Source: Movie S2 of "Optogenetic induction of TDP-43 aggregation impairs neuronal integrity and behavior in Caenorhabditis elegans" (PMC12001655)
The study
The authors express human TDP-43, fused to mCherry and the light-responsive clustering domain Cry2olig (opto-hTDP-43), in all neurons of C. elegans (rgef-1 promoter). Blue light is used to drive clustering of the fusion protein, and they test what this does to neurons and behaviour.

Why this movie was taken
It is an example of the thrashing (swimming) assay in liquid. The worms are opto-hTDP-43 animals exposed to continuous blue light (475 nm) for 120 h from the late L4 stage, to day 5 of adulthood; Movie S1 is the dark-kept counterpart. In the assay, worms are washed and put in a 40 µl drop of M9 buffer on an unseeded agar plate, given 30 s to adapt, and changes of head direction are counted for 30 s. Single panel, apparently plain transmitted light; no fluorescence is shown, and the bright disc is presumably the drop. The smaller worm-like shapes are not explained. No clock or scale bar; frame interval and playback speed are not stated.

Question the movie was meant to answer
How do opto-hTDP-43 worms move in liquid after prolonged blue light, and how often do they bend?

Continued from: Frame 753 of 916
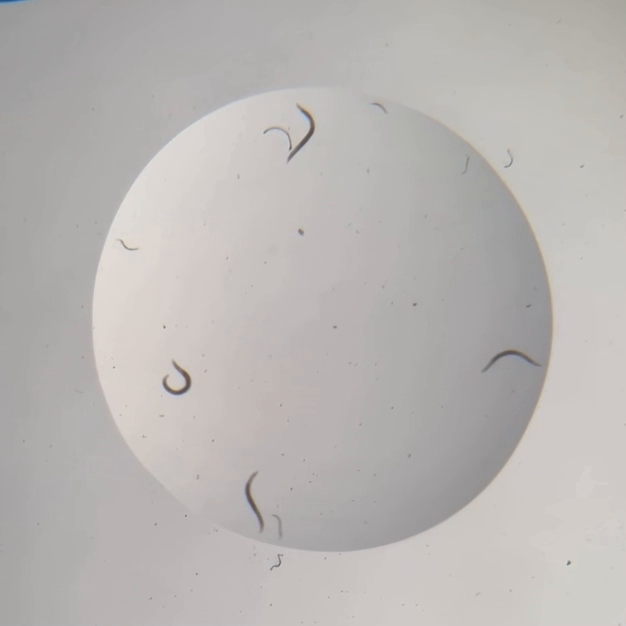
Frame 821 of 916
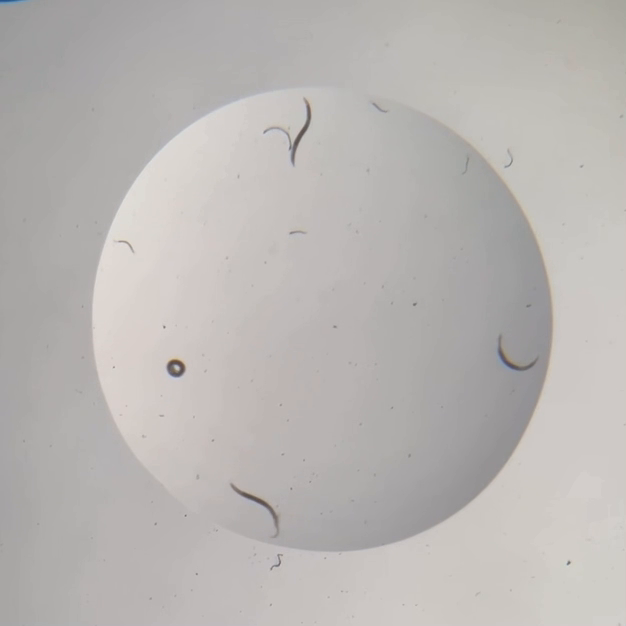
Three adults' motor circuits now alternate together while the fourth coils again. If the movie spans 30 s, the lower worm swaps sides repeatedly from frame 769 at about 0.9 s per cycle. The right-edge worm goes from arch to U and back at the same pace, with one shallow U near frame 793 before a full arch and a deep U. The upper worm also completes two full side-to-side cycles, more slowly and less evenly, at about 1.1 and then 1.7 s. The lower and right-edge rates fall short of the healthy half second, but match the middle of the range in the dark-kept opto-hTDP-43 worms filmed the same way, whose swimmers take roughly 0.6 to 1.5 s. The deficit thus looks more like unreliable maintenance of the rhythm than a fixed slow oscillator.

The coiler hands over through an S at frame 764: its upper end bends opposite to the old curve, and that bend takes over the body until it closes into a ring by frame 798 and stays shut. It is curled to the same side as its ring at frame 686, opposite to its earlier coils. Switching therefore succeeds, but the new phase probably fails to stop.

The compact small worm lengthens again by frame 776 and flexes, as expected if it had been end-on. The thin worm beside the upper adult still keeps its arc.

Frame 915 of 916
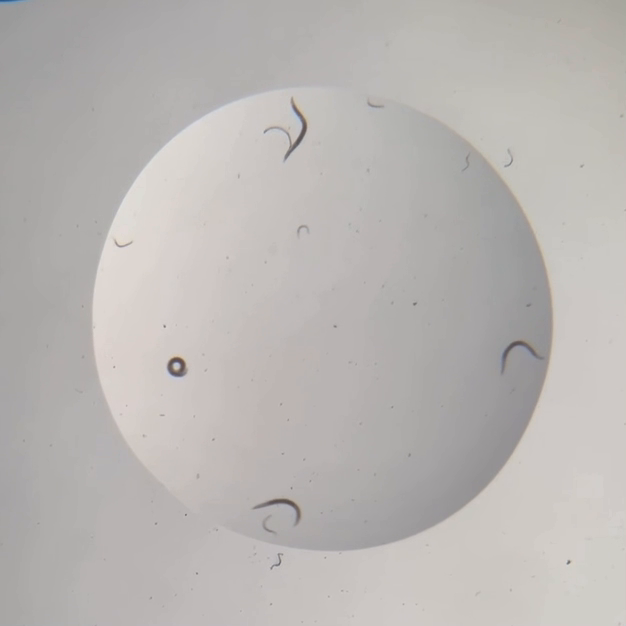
The motor circuits end the movie in different states: two adults swim rhythmically, one bends mostly to one side and one stays coiled. If the movie spans 30 s, the lower worm changes between U and arch about every half second from frame 837 onward, about 1 s per cycle and roughly half the healthy pace. The right-edge worm alternates at the same rate, with full U's near frames 861 and 891 and arches near 847, 877 and 913. Each bend starts at its outer end and reaches the inner end about a quarter of a second later, a quarter of a cycle, so coordination along that body looks intact when it swims.

The upper worm bends to one side around frames 837, 875 and 911, with only a faint counter-bend between. Its timing is steady, about 1.2 s per cycle, but opposing drive is weak. The coiler stays closed from frame 798, nearly 4 s; its ring loosens a little without opening.

The defect is thus mainly in ending a phase and keeping the rhythm going. In the companion movie of dark-kept opto-hTDP-43 worms, four of five swim more steadily and none holds a closed coil beyond a moment, but one is nearly as slow and one stays mostly bent to one side. Blue light alone also harms worms, greatly shortening wild-type lifespan (PMC5834526), so light-exposed worms without TDP-43 are still needed.

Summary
Swimming in C. elegans depends on motor neurons contracting body-wall muscle on one side while relaxing the other, then handing over. In these four adults, opto-hTDP-43 is expressed in all neurons, and the handover works but is irregular. Times below assume the 916 frames span 30 s; the fastest dark-kept worm then cycles in about 0.6 s, near the healthy half second, which supports that assumption. Early on (frames 1–241), the right-edge and lower worms take about 1.6–2 s per cycle, and one worm stays coiled for over 3 s (frames 9–107). That worm relapses, loosens and recoils throughout, holding a spiral for about 4.5 s (frames 497–635) and a ring for nearly 4 s to the end (frames 798–915). The right-edge worm also forms a ring (frames 401–449) but escapes. The lower worm reaches 0.8 s per cycle (frames 393–461), loses the rhythm, then regains it; from about frame 769 it and the right-edge worm run at 0.9–1 s. The upper worm settles late to about 1.2 s with a weak opposite bend. While the right-edge worm swims openly, its bends travel along the body with a normal-looking delay, so the wave machinery works, but the neurons probably fail to end phases and sustain the rhythm reliably.

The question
The worms swim slowly and intermittently, with deep, prolonged or one-sided bends and recurrent coiling. Whole-body reversals over the movie number roughly 37 for the lower worm, 33 for the right-edge worm, 25 for the upper worm and about 7 for the coiler; these are not the authors' head-direction counts, since which end is the head is uncertain. The same measure in the dark-kept movie gives about 100, 80, 60, 40 and 6 per 30 s for its five adults (the 80 and 40 scaled from partial tracks). The light-exposed worms are therefore mostly slower, but the groups overlap: one dark worm is also nearly locked in a one-sided C. Sustained closed coils appear only after light. Two short movies cannot establish a rate difference, and neither shows that TDP-43 clustering is the cause: no clusters are visible, pan-neuronal human TDP-43 without light already reduces thrashing and causes coiling (PMC10163325), and continuous blue light itself shortens wild-type lifespan (PMC5834526). Light-exposed worms without TDP-43 are needed.

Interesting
1. One animal coils to either side: its coils before frame 640 curl one way, and its rings near frames 679–709 and 798–915 curl the other. Release usually begins when the end wound inside slides out and bends the opposite way (frames 101–125, 253–275, 393–421), or when the outer end does so (frame 641). This suggests failed phase termination rather than fixed dorsal-ventral imbalance. I am fairly confident of the sides, less of the mechanism. Calcium imaging of dorsal and ventral motor neurons and muscle during coiling, plus aldicarb and levamisole tests, could separate neuronal from muscle causes.

2. Single adults shift between slow and fast bouts, so the rhythm generator may be intact but poorly maintained, and a 30 s mean may hide this. The two fastest dark-kept worms keep a much steadier rhythm, but not all do. I am confident of the variation, less of its meaning. Longer, timed tracking should show whether bouts follow cluster load.

3. Some small worms flex, while the thin one beside the upper adult, and two outside the disc, keep nearly the same shape from frame 67 to 915. They could be dead, stuck or paralysed larvae affected by the transgene, or shed cuticles. I am sure of the stillness, not the cause. Touch tests, mCherry imaging and moving them to fresh buffer would help.

